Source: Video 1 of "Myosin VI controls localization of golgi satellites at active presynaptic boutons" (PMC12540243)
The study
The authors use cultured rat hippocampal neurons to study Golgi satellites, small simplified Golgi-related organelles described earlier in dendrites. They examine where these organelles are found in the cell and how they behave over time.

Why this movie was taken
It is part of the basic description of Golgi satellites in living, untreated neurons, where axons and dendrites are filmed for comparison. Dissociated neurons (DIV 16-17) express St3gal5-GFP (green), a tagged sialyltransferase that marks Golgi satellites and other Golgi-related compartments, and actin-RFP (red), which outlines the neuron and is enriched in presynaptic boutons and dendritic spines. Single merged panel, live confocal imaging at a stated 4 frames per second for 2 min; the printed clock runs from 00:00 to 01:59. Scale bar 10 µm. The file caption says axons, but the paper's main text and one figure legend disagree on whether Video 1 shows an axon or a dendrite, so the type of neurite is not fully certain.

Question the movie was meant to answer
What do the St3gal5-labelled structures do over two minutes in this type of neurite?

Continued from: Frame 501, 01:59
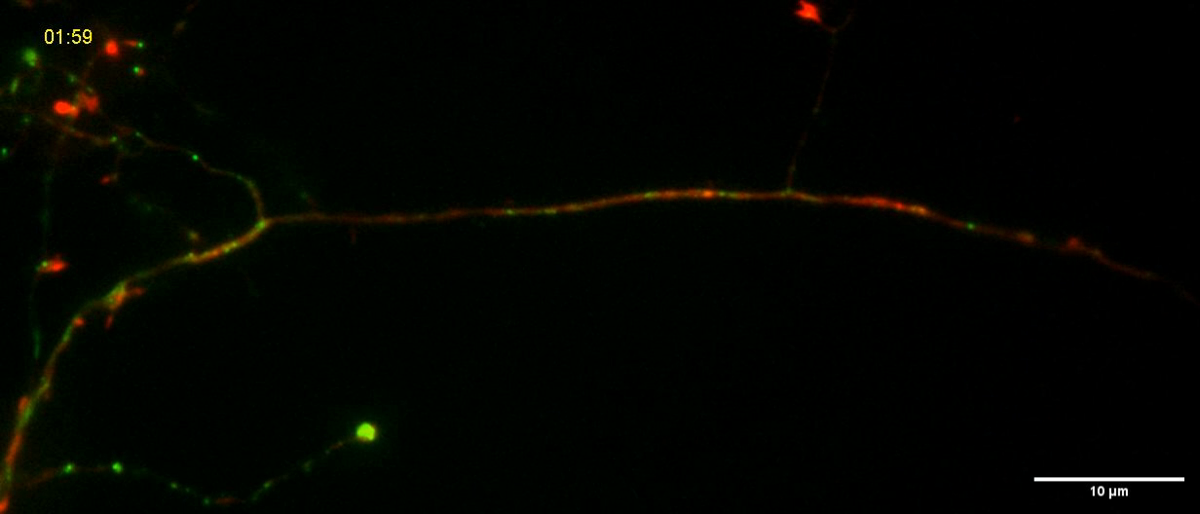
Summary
This neuron keeps St3gal5-labelled compartments far out in its thin processes, where many sit parked while others are carried in intermittent, independent runs. From the first seconds, carriers in the thicker shaft moved one after another toward its thick end, mostly at 0.3–0.6 µm/s. Between 00:14 and 00:50 one carrier travelled close to 18 µm inward along the long neurite while others ran outward. At 00:32–00:36 the side-branch cluster separated into two puncta. The brighter one crossed the junction by 00:39 and went on, with stops of up to 13 s, more than 20 µm down the thicker shaft by 01:47. The smaller one ran outward until about 00:48, met another punctum, and one of the two came back and parked from 01:18. From 01:00 a carrier worked inward from the far end, and from 01:30 another covered about 15 µm inward at up to 0.9 µm/s. This stop-and-go travel fits microtubule motors that engage and release carrier by carrier, although the motors were not imaged. The beaded process and its terminal bulb held their pattern throughout.

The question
In this neurite, St3gal5 structures divide their time between waiting and running. Roughly half to 70% of the resolved puncta sit at lasting sites at any moment; the rest move at about 0.3–1.2 µm/s, pause and restart. Direction depends on place: about four-fifths of the moving signal in the thicker shaft heads toward its thick end, whereas traffic along most of the long neurite is nearly balanced. Clear examples are the side-branch cluster at 00:16 and its absence at 00:50, the returning punctum at 01:20, and the far-end carrier at 01:20 and 01:59. The movie answers the question well for behaviour. It does not show the soma or which puncta are true satellites. The movie's title card says axons, and the companion dendrite movie looks different: thick, spine-studded shafts whose St3gal5 puncta nearly all stay parked for two minutes, with an occasional slow mover. That contrast favours an axon here but does not prove it.

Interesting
First, carriers slow or stop at actin-rich places such as the base of the forked protrusions (01:08–01:10) and the swelling below them, then continue. Yet over the runs that could be followed, pause positions were no closer to actin-rich sites than chance, and a 13 s stop (01:24–01:37) fell on plain shaft. Confidence that actin itself sets these pauses is therefore low. In dendrites, actin patches do stall lysosomes (PMC6669925), and a companion movie shows a St3gal5 punctum resting for over a minute at a swelling labelled by synaptotagmin uptake. Synaptic labelling and mild latrunculin treatment during two-minute filming would separate synapse-specific stops from general ones.

Second, puncta meet, stay together and part. In the side branch, two met around 00:48 and separated at 01:03, and a faint outward carrier reached a returning one at about 01:17. The meetings are well supported; whether membrane or enzyme is exchanged is unknown. Photoactivating one punctum before a meeting, with super-resolution imaging, could show whether label passes to the other.

Third, St3gal5 puncta in the beaded process stayed fixed for two minutes while nearby neurites carried traffic. The immobility is clear, but its cause is not: this process could have impaired transport, perhaps with a dystrophic or retraction bulb, or belong to another cell. Imaging mitochondria, EB3 comets and a viability dye there would help, as would longer filming.

